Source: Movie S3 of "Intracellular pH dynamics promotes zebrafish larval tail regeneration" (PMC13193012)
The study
The authors measure intracellular pH in zebrafish larvae, cut off the tail tip, and test what changing pH does to the events that follow. One tool is EIPA, a drug that inhibits Na+/H+ exchangers.

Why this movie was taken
It shows a tail before any amputation, in 200 µM EIPA, as a baseline for movies of cut tails. The live, anaesthetised larva, about 3 days old, is Tg(mpx:dendra2); Tg(cdh1:cdh1-tdTomato): neutrophils are orange and cell membranes (E-cadherin-tdTomato) grey. Single panel; each frame is a maximum projection of a spinning-disk confocal stack, one every 2 min, 10 frames, clock in hh:mm. Filmed at room temperature (21 to 23°C). Scale bar 50 µm.

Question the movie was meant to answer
Where are the neutrophils in an uncut tail in the drug, and how, if at all, do they move?

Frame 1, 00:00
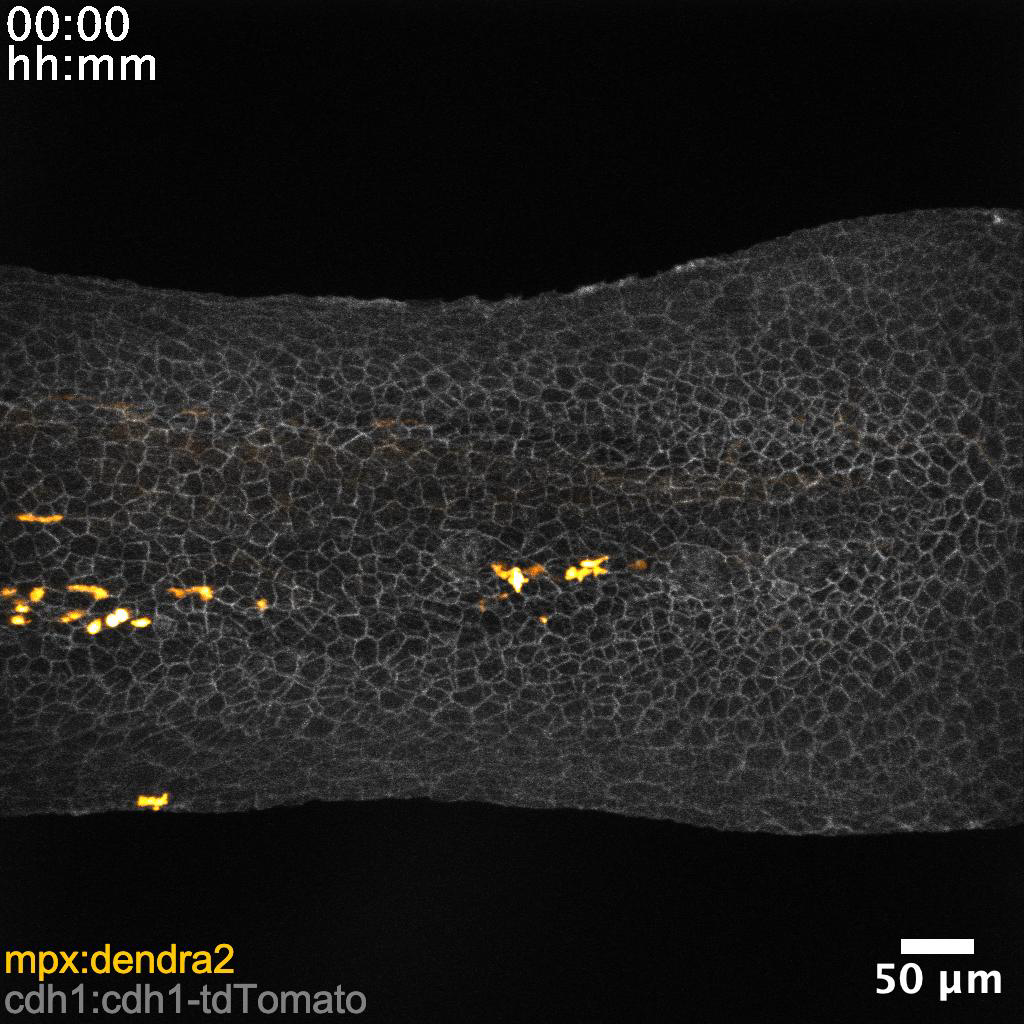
The tail is at rest in this frame: its epidermis is unbroken, and its neutrophils are mostly gathered along the presumed ventral side of the body axis. Cdh1-tdTomato outlines epithelial cells whose E-cadherin junctions join them into a continuous sheet, from the trunk side out to the fin folds, with no gap or wound margin. That sheet separates tissue fluid from the dilute bath; in larval zebrafish, fresh water entering through a breach triggers rapid neutrophil recruitment, which isotonic baths suppress (PMC12916771).

The mpx:dendra2 neutrophils form one crowded group in a band that is probably the caudal haematopoietic tissue, the larval niche where they are made and held, and a smaller group further toward the tail tip. One elongated cell lies dorsal to the crowded group, and one sits alone near the edge of the presumed ventral fin fold, as a patrolling cell might. Several crowded cells are compact, while others are elongated or irregular, suggesting that some are polarised, although one frame cannot show movement. The faint row of streaks along the dorsal side of the axis is too dim to call neutrophils; pigment cells are one possibility.

EIPA should block Na+/H+ exchangers, which export acid. In human neutrophils, inhibiting NHE1 limits how fast stimulated cells go but not how straight they go (PMC10245588). The coming frames test whether neutrophils in the drug, without a wound, stay put, wander or mobilise. Any effect of EIPA itself needs the DMSO tail for comparison.

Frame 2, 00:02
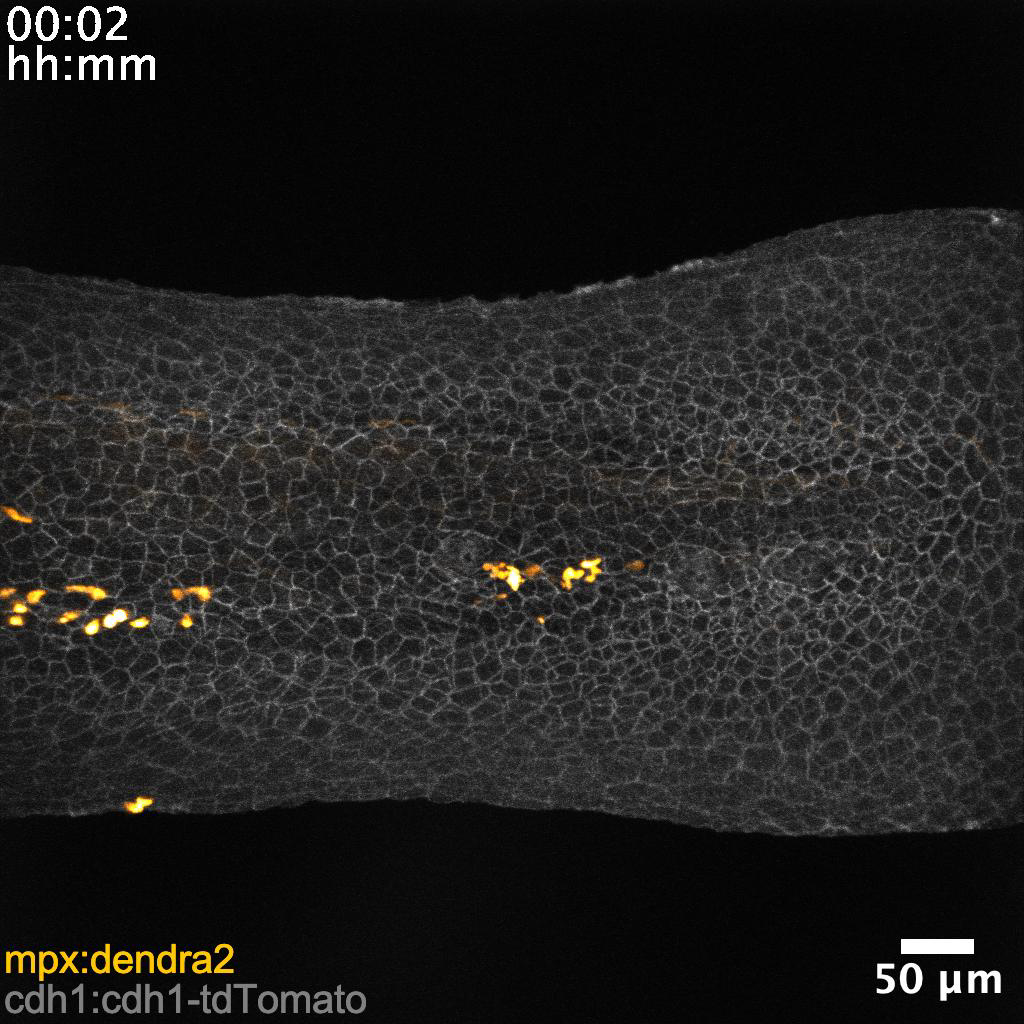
Neutrophils in the unwounded, EIPA-treated tail are not all at rest: a few crawl or relocate while most hold position. The lone fin-fold cell changes shape and shifts roughly 8 µm toward the trunk along the fin margin. The elongated cell above the crowded group advances about 15 µm the same way and tilts, now reaching the limit of the field. At several µm per minute, both fit amoeboid crawling, driven by actin at the front and myosin contraction at the rear, so the drug has not abolished motility.

A small cell at the tailward end of the crowded group is gone, and another appears about 50 µm trunkward. If they are the same cell, it moved faster than crawling usually allows and was probably carried in venous flow; otherwise one left and another arrived.

The remaining crowded cells barely move, consistent with niche retention, while the tailward group reshapes in place. The epidermis stays unbroken, and no neutrophils stream toward the tail tip.

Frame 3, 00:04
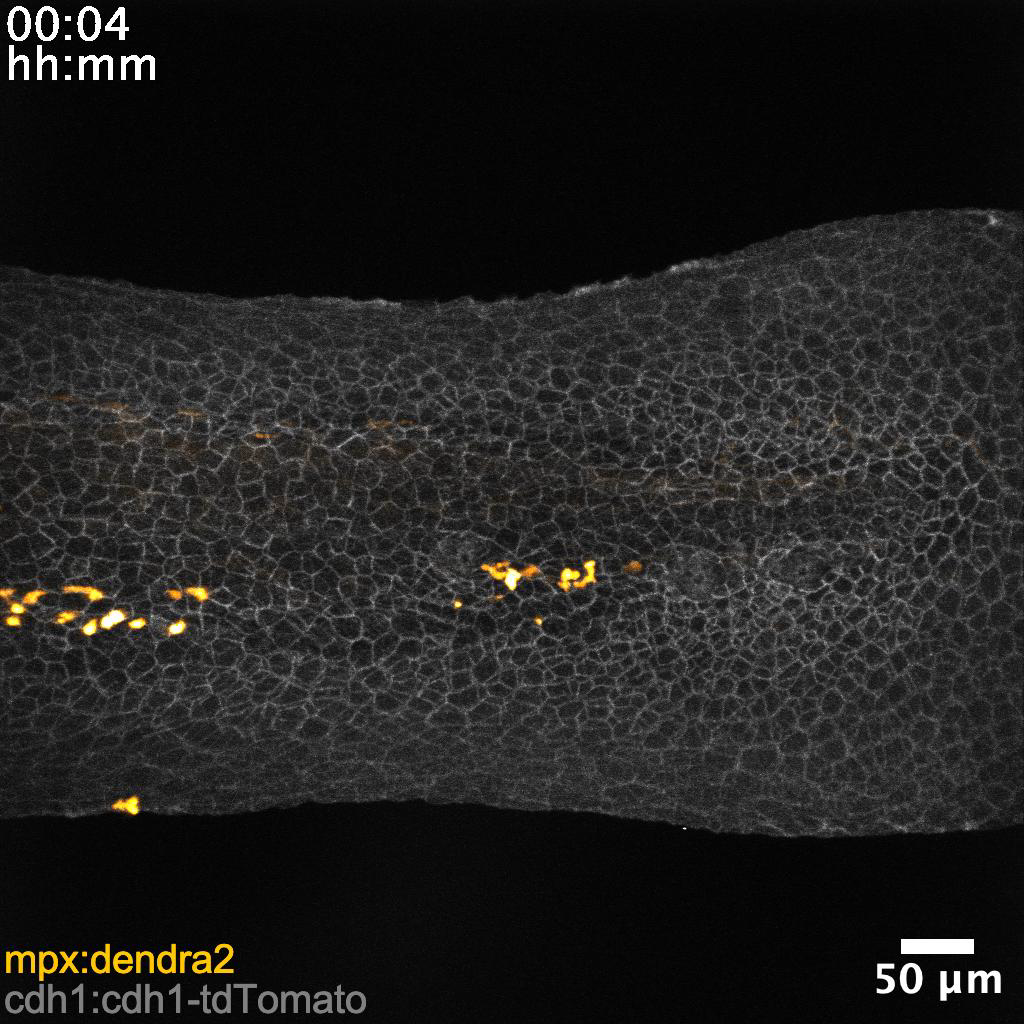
Individual neutrophils keep crawling in the intact tail in the drug, with no sign of a shared tailward response. The lone fin-fold cell moves only about 5 µm further trunkward along the margin after allowing for tissue drift, so it slows from about 4 to 2.5 or 3 µm/min. It now tapers ahead and is broad behind, so it has kept its direction for two intervals. Protrusion and rear retraction therefore still work in this cell, though one cell cannot show whether EIPA slows them. The elongated cell dorsal to the crowded group has all but gone, leaving a trace at the limit of the field, so it most likely continued trunkward out of view.

In the presumed niche, most neutrophils hold position, but one at its tailward end rounds up, brightens and shifts several µm, perhaps partly by changing depth. A small bright spot appears trunkward of the tailward group; it could be a cell or cell part crawling from a dim spot nearby, rising into focus, or arriving in blood. A brighter, elongated spot also appears among the faint dorsal streaks, possibly a cell passing in blood. The tailward group reshapes in place, and the epidermis stays continuous.

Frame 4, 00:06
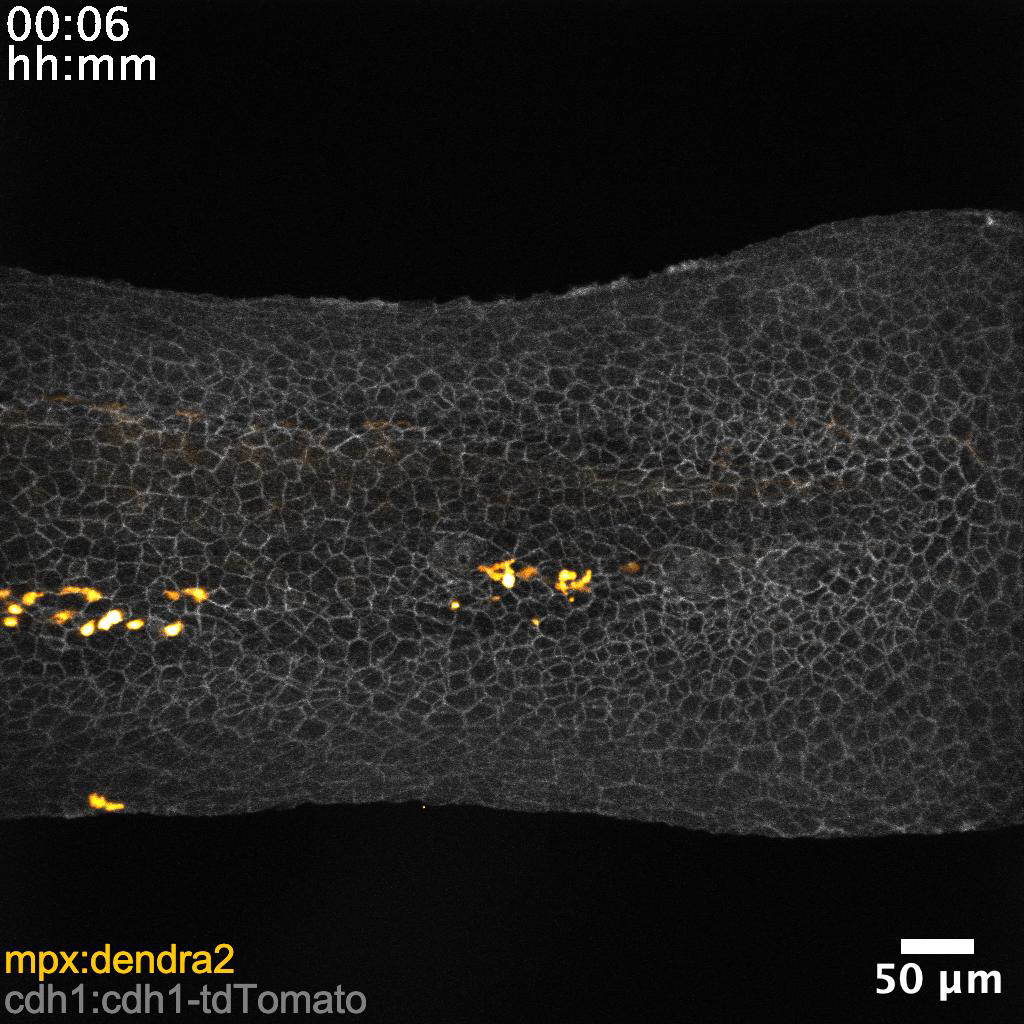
The lone fin-fold neutrophil speeds up sharply and stays on course along the margin, moving about 15 µm trunkward after allowing for drift, or 7 to 8 µm/min against about 3 in the previous interval. Its shape has reversed: the tapered front has become a broad leading end with a thin tail, as if an actin-driven protrusion filled with cell body while the rear was still retracting. EIPA therefore has not stopped it from polarising or moving persistently, although partial slowing cannot be excluded.

The presumed niche neutrophils keep their spacing; they shift trunkward by 1 to 2 µm together with the epidermis, so this is tissue drift. In the tailward group, cells rearrange their protrusions without leaving, so they are active but not migrating. The small bright spot trunkward of them stays put, so it is not being carried in flow now. The brighter elongated spot among the dorsal streaks has gone after a single frame while the streaks remain, which fits a cell passing in blood, or one that briefly entered the imaged depth. The epidermis remains intact, with no neutrophil advance toward the tail tip.

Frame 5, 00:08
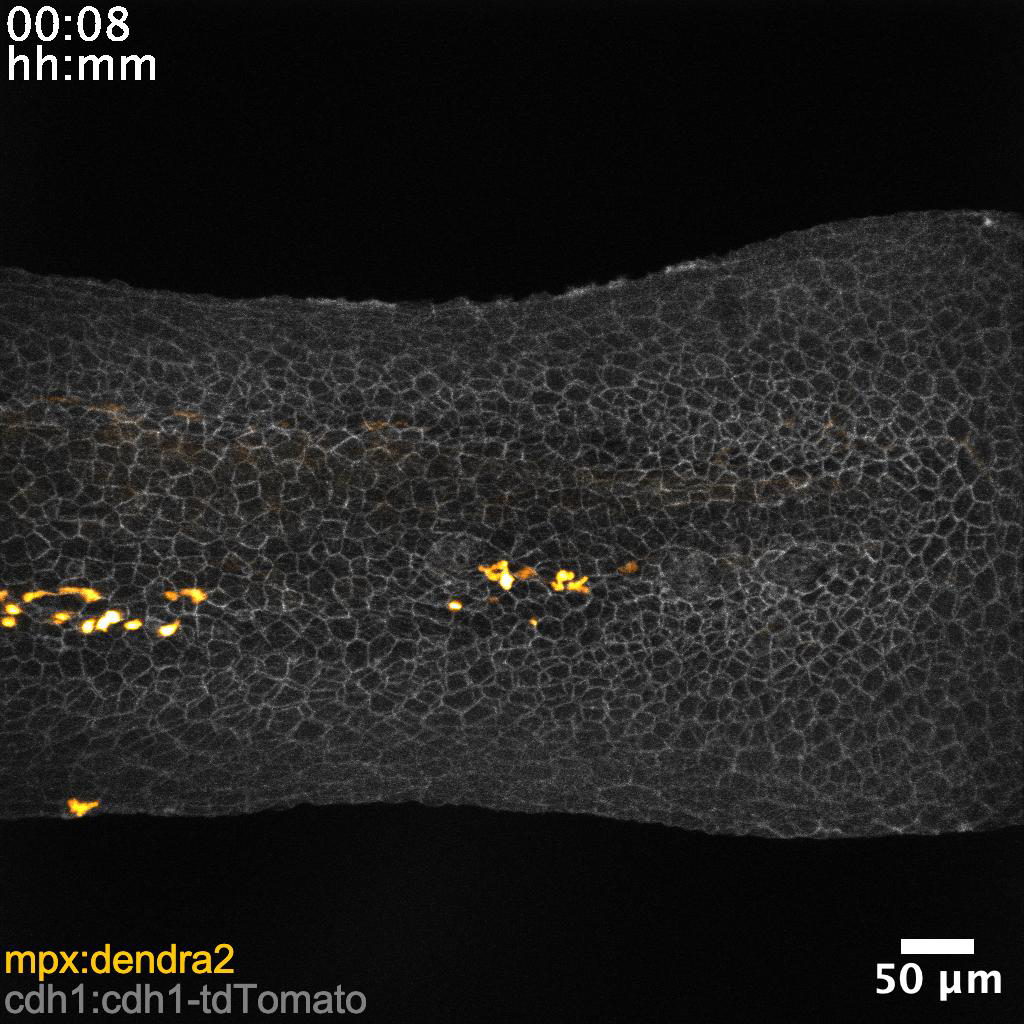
The lone fin-fold neutrophil continues trunkward along the margin, covering about 14 µm in 2 min after allowing for tissue drift, so it holds its fast pace of about 7 µm/min. Its broad front has split into two blunt lobes, while a short tail trails behind. Probably two actin-rich protrusions are competing at the front, a common way for neutrophils to probe and steer. With EIPA present, this cell has kept the same overall direction for four intervals, although its speed has varied nearly threefold.

In the presumed niche, neutrophils remain in place but are not inert. The tailward-most bright cell changes from oval to pointed, extending a short process dorsally and tailward, and a compact cell in the upper row stretches about 10 µm until it nearly touches its longer neighbour; neither cell body travels far. The small spot trunkward of the tailward group grows and brightens without moving, which favours a cell or cell part coming into the imaged depth over one drifting in blood. The tailward group again only reshapes, beneath an unbroken epidermis.

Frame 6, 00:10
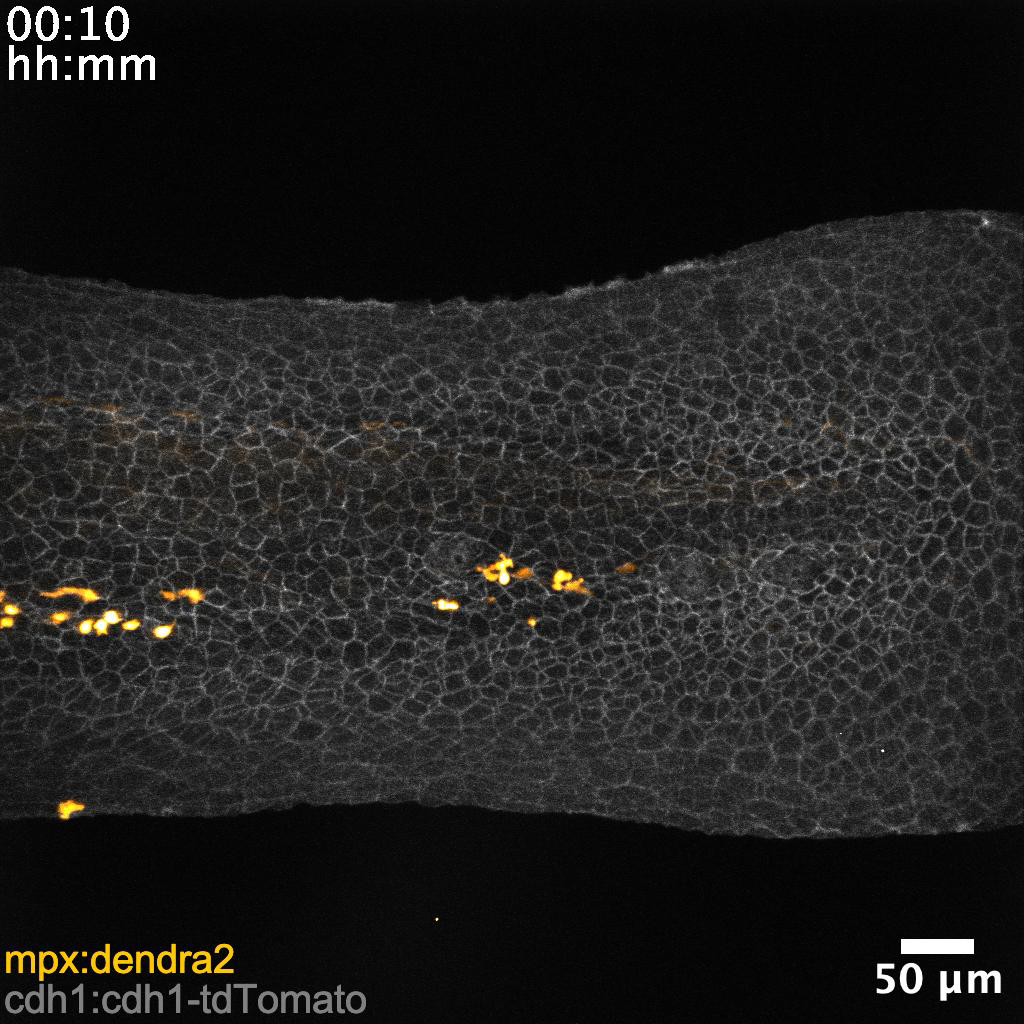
The lone fin-fold neutrophil keeps crawling trunkward along the margin but slows by half, to about 6 µm in 2 min, or 3 µm/min after allowing for tissue drift. Its trailing process has shortened and its body is more compact, probably because the rear contracted while neither front lobe became dominant. Earlier intervals were also uneven, so this slowing alone is not evidence of drug inhibition.

The small spot trunkward of the tailward group now looks like an active neutrophil: it stretches from about 9 to 18 µm, its trunkward end advancing while its rear hardly moves. That fits protrusion before rear retraction, although more of the cell entering the imaged depth could contribute.

In the presumed niche, the compact upper-row cell that had reached toward its longer neighbour loses its separate outline. Its former place is empty and the joint profile is thicker where they met, so it probably moved several µm against the neighbour, perhaps also sinking partly out of the imaged depth. In the tailward group, the brightest cell pushes a process dorsally. Motility remains local and individual, with no advance toward the tail tip.

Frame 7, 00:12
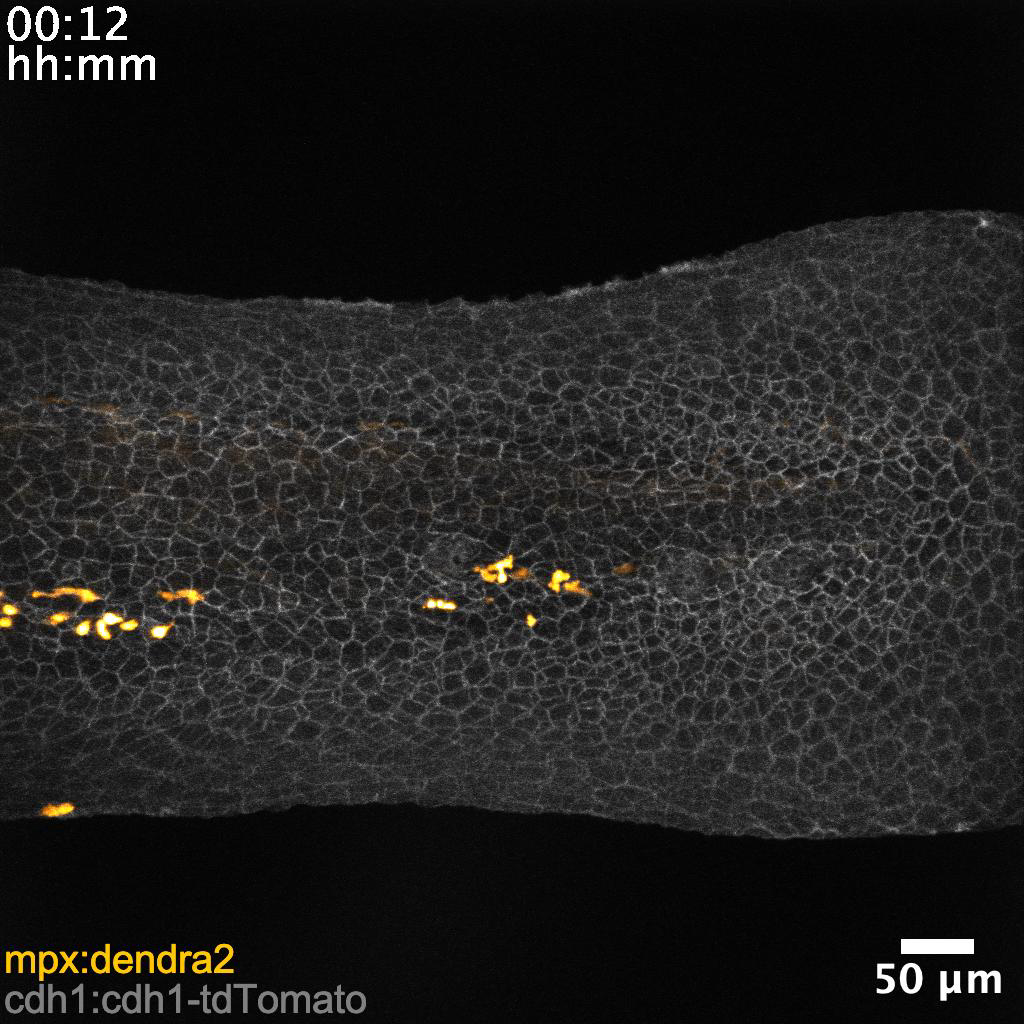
The lone fin-fold neutrophil appears to settle on one front and push on trunkward. Its two lobes are replaced by a single elongated body along the margin, whose leading end advances about 10 µm while the rear moves about 6 µm. Probably one actin-rich protrusion outcompeted the other. The cell body covers 6 to 7 µm, so the slower pace persists but the direction holds, still with no sign that EIPA has halted polarity.

The neutrophil trunkward of the tailward group extends again, from about 18 to 22 µm, in the same direction while its rear barely moves beyond drift. It now looks beaded, either one lobed cell or closely apposed cells. Within the tailward group, the brightest compact body shifts about 5 µm dorsally, following the process it had sent that way.

In the presumed niche, one crowded cell stretches into a curved form. In the upper row, a compact body re-emerges at the trunkward end of the long profile, joined to it by a narrow neck, as if the neighbour that had come against the longer cell is backing off. Near the tailward group, a small ventral spot enlarges, by spreading or rising into the imaged depth. The epidermis stays continuous, with no collective advance.

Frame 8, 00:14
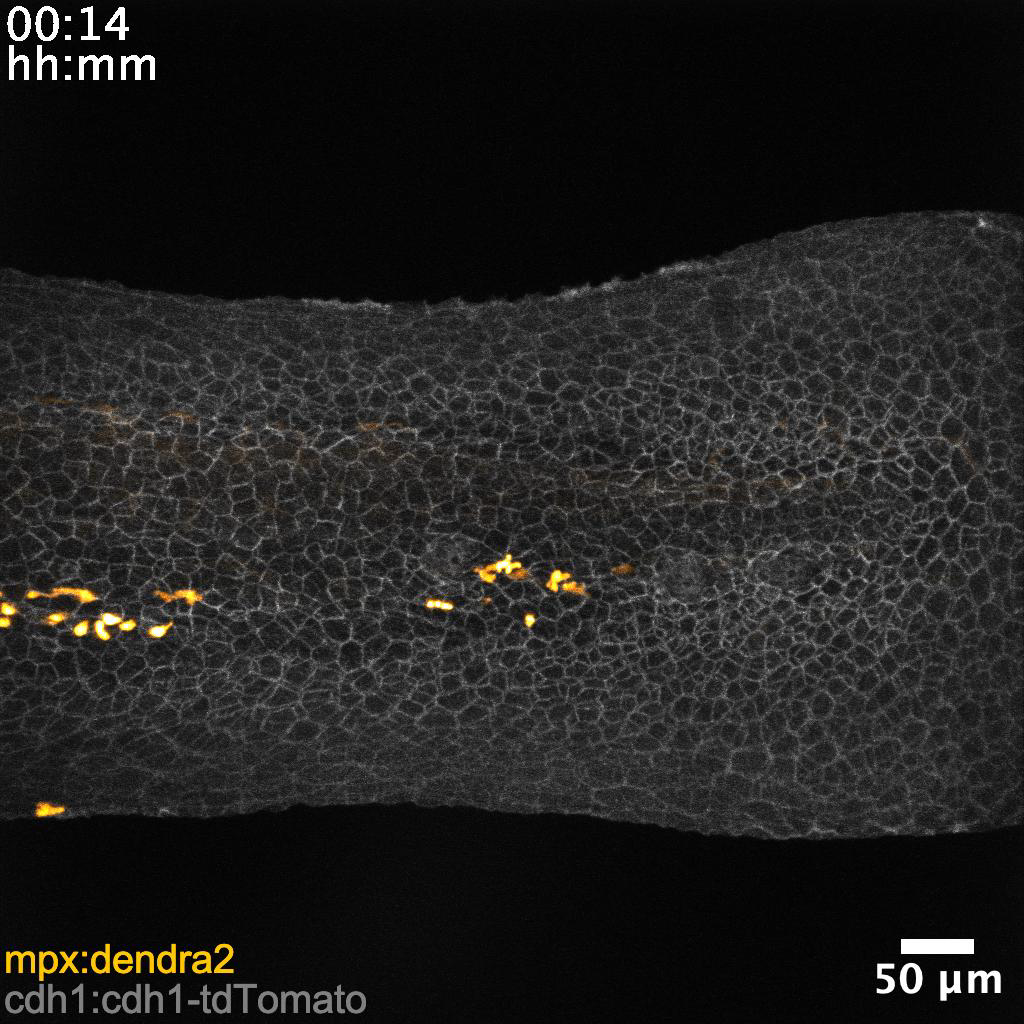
The lone fin-fold neutrophil is mainly bringing up its rear this interval. Its leading end gains only about 3 µm trunkward while the tail advances about 6 µm, so the stretched body shortens into a wedge with a broad, slightly lobed front. Actomyosin contraction probably pulled the rear in while the new front widened. Net travel is 5 to 6 µm after drift, slightly less than before, and the heading is unchanged. Similar stretch-and-contract swings came earlier, so a drug effect need not be invoked.

The neutrophil trunkward of the tailward group shortens from about 22 to 18 µm, losing length at both ends and its faint trunkward tip. Its earlier extension therefore looks like probing, not the start of migration.

In the presumed niche, the compact body at the trunkward end of the long upper-row profile grows more distinct and moves 2 to 3 µm further away, so two neighbours are probably parting; the others hold position. In the main tailward cluster, the brightest body shifts another 4 µm dorsally and spreads into an arch, so it is moving within the group as well as reshaping. The epidermis remains intact, with no advance toward the tail tip.

